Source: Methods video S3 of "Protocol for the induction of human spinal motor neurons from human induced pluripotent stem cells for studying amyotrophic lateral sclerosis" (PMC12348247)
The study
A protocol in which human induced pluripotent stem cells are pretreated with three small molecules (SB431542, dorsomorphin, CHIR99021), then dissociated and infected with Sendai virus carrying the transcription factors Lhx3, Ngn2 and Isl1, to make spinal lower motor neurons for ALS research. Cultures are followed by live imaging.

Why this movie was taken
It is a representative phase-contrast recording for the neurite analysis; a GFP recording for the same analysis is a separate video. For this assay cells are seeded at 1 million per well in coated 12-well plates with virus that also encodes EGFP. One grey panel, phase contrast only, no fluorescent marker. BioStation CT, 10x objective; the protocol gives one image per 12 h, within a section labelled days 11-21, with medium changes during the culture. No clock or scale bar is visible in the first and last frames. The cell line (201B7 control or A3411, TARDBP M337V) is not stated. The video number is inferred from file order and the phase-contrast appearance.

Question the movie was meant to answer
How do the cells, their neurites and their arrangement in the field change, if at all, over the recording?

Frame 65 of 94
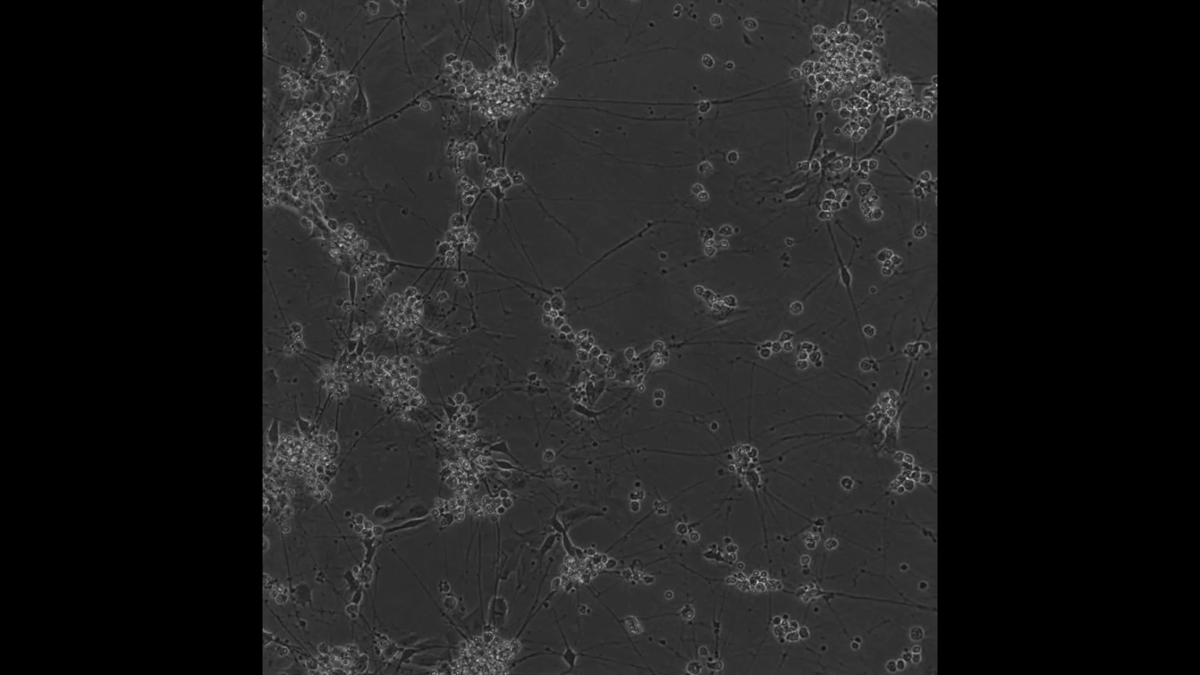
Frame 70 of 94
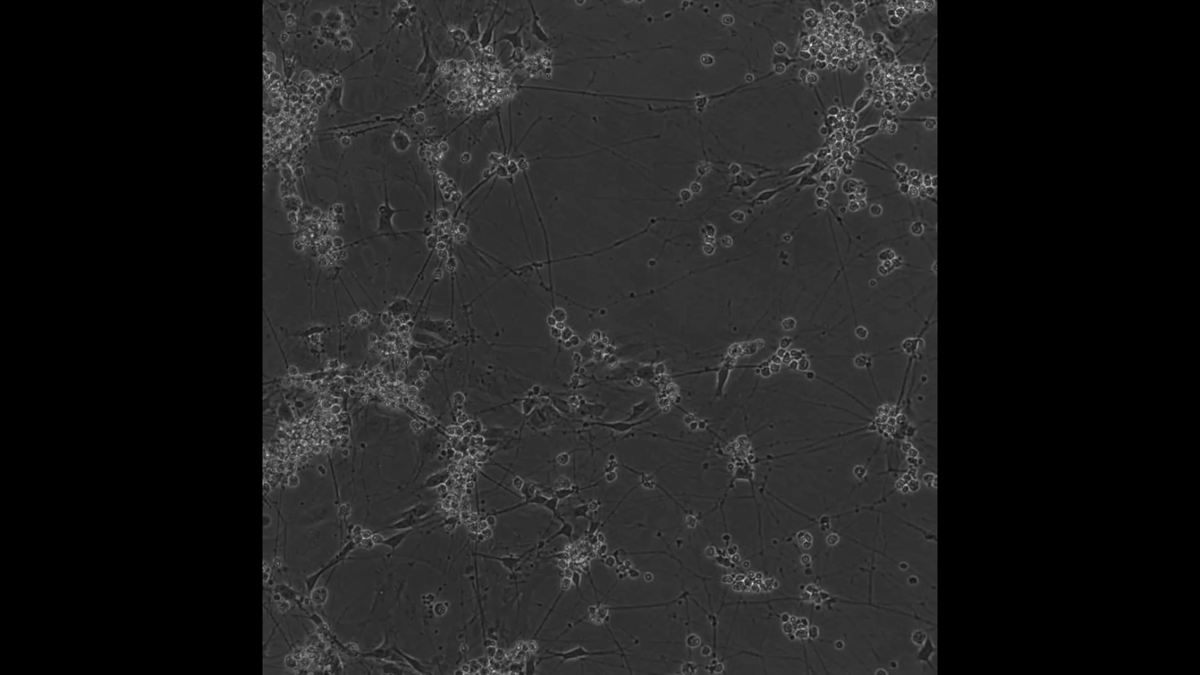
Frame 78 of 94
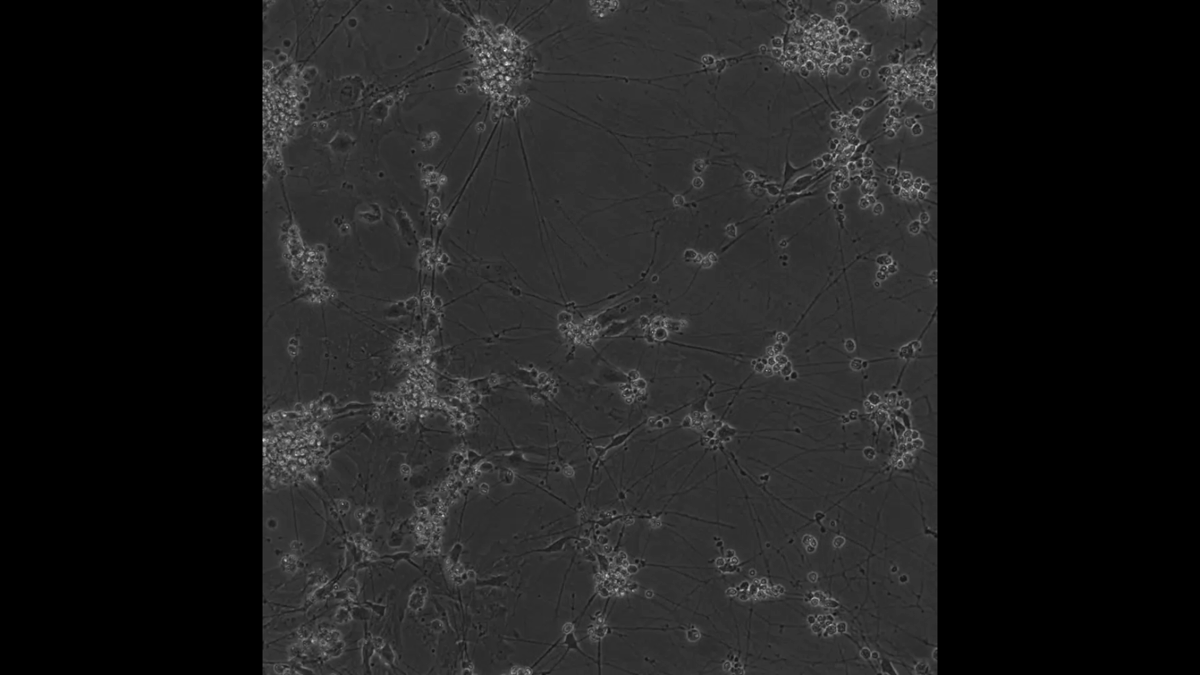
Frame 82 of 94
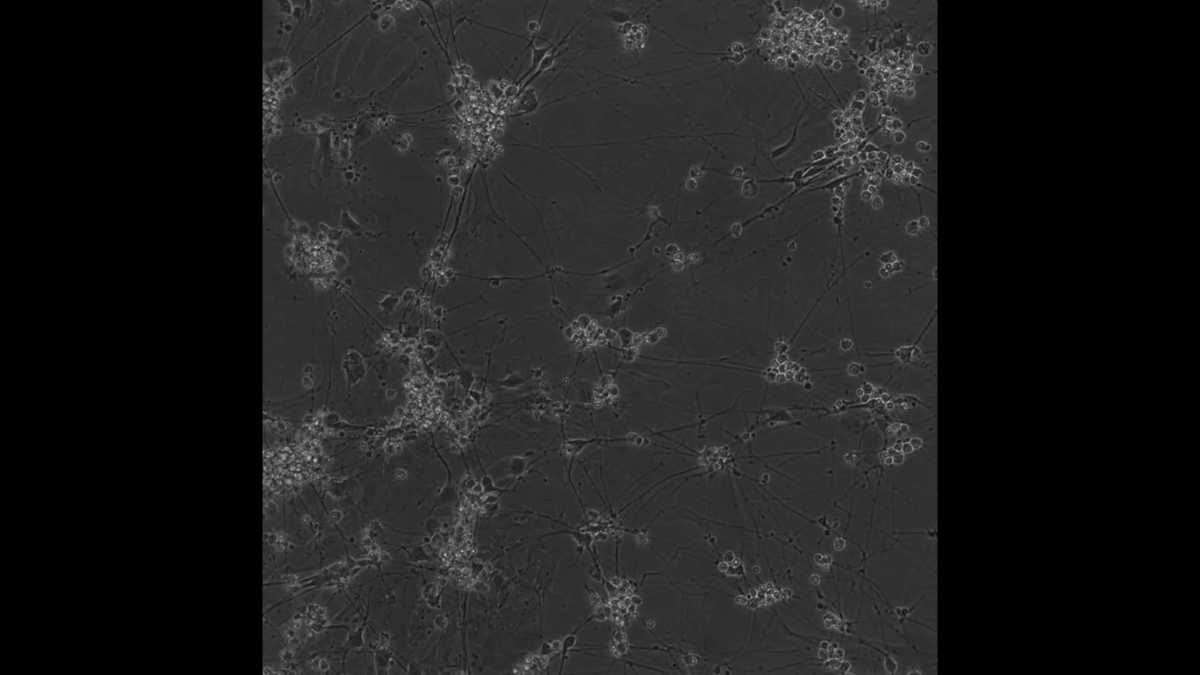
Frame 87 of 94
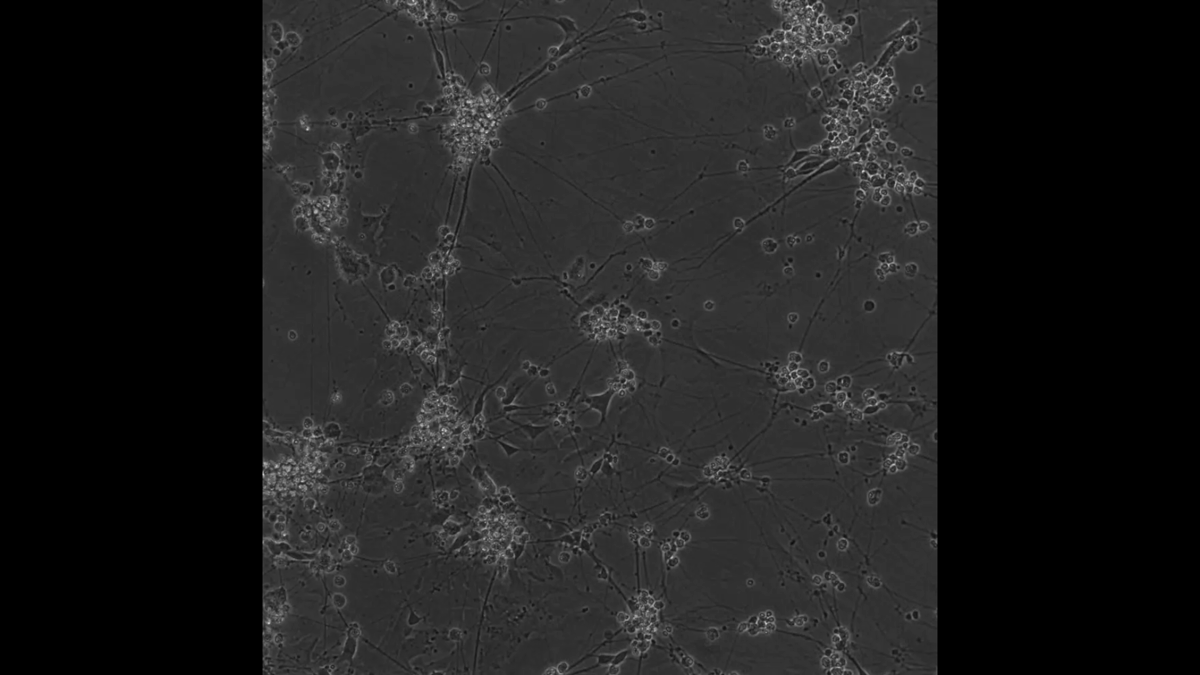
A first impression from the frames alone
Rounded cells collect on neurites that seem to belong to other cells. Frames show rounded, phase-bright cells in beads and knots along straight neurites and at their crossings. The groups shift along the route while the route remains. The companion EGFP comparison recorded in the notes found labelled neurites crossing at some clusters with no clear labelled soma. Inference: many clusters may be unconverted or weakly expressing cells using a small set of neurons' neurites as adhesive tracks, rather than motor neuron somata aggregating by themselves. If so, cluster shape in this assay partly reports bystander cells. Dying cells simply sticking to neurites would look similar.

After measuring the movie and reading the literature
Dim round cells sit on bright neurites
In one field of a human motor-neuron culture, small round cells that are dim in the green channel lie on bright green neurites more often than chance, but the images cannot show what these cells are, who owns the neurites, or whether the cells moved to the neurites or the neurites grew to them.

Three tests that the first reader's interpretation needs cannot be run here: cell identity stains, a viability marker, and imaging fast enough to see movement. The claim is therefore limited to contact in one field.

That contact is real. The movie has 22 distinct images, 12 h apart by protocol, and mmc4 is the EGFP channel of the same field and times. In images 15-21, which cover frames 65-94, 578 of 751 rounded cell-images outside clumps lie within 5 px of a bright neurite, against about 0.45 by chance. With isolated, dim cells and equally isolated, dim control positions, 165 of 281 are near a neurite against 0.37 expected, and 164 of 281 have neurite on two sides against 0.42. Single images agree for nearness (20 of 35, 23 of 39, 17 of 41), but image 15 shows no two-sided excess. The association is present from the first image, so it does not arise at frames 65-91, and 116 of the 281 strict cells lie off any detected neurite.

The interpretation cannot be decided. Many dim cells are not blank: 95 of 158 off-neurite cells far from labelled somata are brighter than their surroundings by more than 3 grey levels. That could be weak EGFP or autofluorescence of dying cells. About half of phase-visible neurite length has no detected EGFP neurite beside it, and that part shows no EGFP excess, so bright neurites are not the whole network and unlabelled neurons are likely (inference). The protocol uses only EGFP virus at MOI 5 and expects about 80% induction, which argues against most cells being unconverted, without identifying any.

Nor is there evidence that cells travel on tracks. With local registration, later cells on earlier neurites give an excess of 0.13 and the reverse 0.17; neurites on their own later image give 0.15.

All the paper's figures were viewed. None overlays phase and EGFP, and the text read does not discuss the contact. The nearest work, in rat and locust, already links clustering to neurite bundles and tension; aggregation is routine in iPSC motor neurons, and mixed label is expected with this vector.

Best reading: neurite-cell adhesion in a culture of mixed and weak label, about 0.5. What is new is only the count. One field, unknown line, no independent repeat.

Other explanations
1. Unconverted bystanders on a small set of neurites (first reader), about 0.15 as main cause. For: dim cells with bright neurites passing. Against: faint green in 95 of 158 scatter-controlled cells; much phase-visible neurite length is unlabelled; the neurite protocol uses only the EGFP virus at MOI 5, so most cells should have been infected, and about 80% induction is expected. None of these identifies a cell.
2. Dead or dying cells stuck to neurites, about 0.2. For: rounded form; faint or speckled green, which may be autofluorescence. Against: nothing decisive; no viability marker. Cell positions persist only weakly (0.13 vs 0.04).
3. Somata owning the neurites, about 0.1 as main cause. Pass-through geometry in 164 of 281 strict late cells vs 0.42 by chance does not exclude it, since a neuron can have two processes.
4. Chance, density gradient or misregistration, about 0.05: local-shift nulls and the 4 px limit argue against.
Direction of movement: with local registration, later cells on earlier neurites give excess 0.13, earlier cells on later neurites 0.17, same image 0.31; the positive control, neurites on their own later image, gives only 0.15. The test sees persistence but not direction, and gives no support for cells travelling onto fixed tracks.

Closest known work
Nearest: PMC3222678 (opened, passages): rat hippocampal somata cluster while neurites fasciculate, with proposed mechanical coupling. Same: cell groups on neurite bundles. Differs: primary neurons on confined patterns, sampled over hours.
PMC3904852 (opened, passages): locust neurons move under neurite tension into clusters joined by bundles. Differs: species, no label split.
PMC11525838 (opened, passages): iPSC motor neurons form long bundles and large aggregates, depending on coating. Same cell class; no reporter-to-neurite score in the passages read.
PMC5363292 (opened, passages): Sendai Lhx3-Ngn2-Isl1-EGFP; 93-95% of EGFP-positive cells are HB9-positive but 22-32% of all cells after neural pretreatment; vector number may vary between cells. Explains mixed label without any new mechanism. No adhesion score in the passages read.
PMC12361731 (keyword passages): nothing relevant in the hits.
Left as new: only the count of dim rounded cells on EGFP neurites in one registered field of this protocol.

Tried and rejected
Detector threshold lowered after it missed many cells. Median EGFP per cell dropped because a crossing neurite makes a dark cell look labelled; 20th-percentile fill used instead, but it has no clean gap late in the movie, so no labelled percentage is claimed. Lag test with global registration: 0.06 and 0.07, too weak; repeated with local registration and a positive control, still no direction. Neurite persistence with global registration is weak (0.39 vs 0.28), so 'the route remains while groups shift' rests on hand-viewed examples only. Image 8 fails the whole-shift pass-through test; image 15 fails strict pass-through. An earlier draft gave image 14 as frame 65; it is frames 61-64, and the late block is now images 15-21. mmc1 and mmc2 not measured.

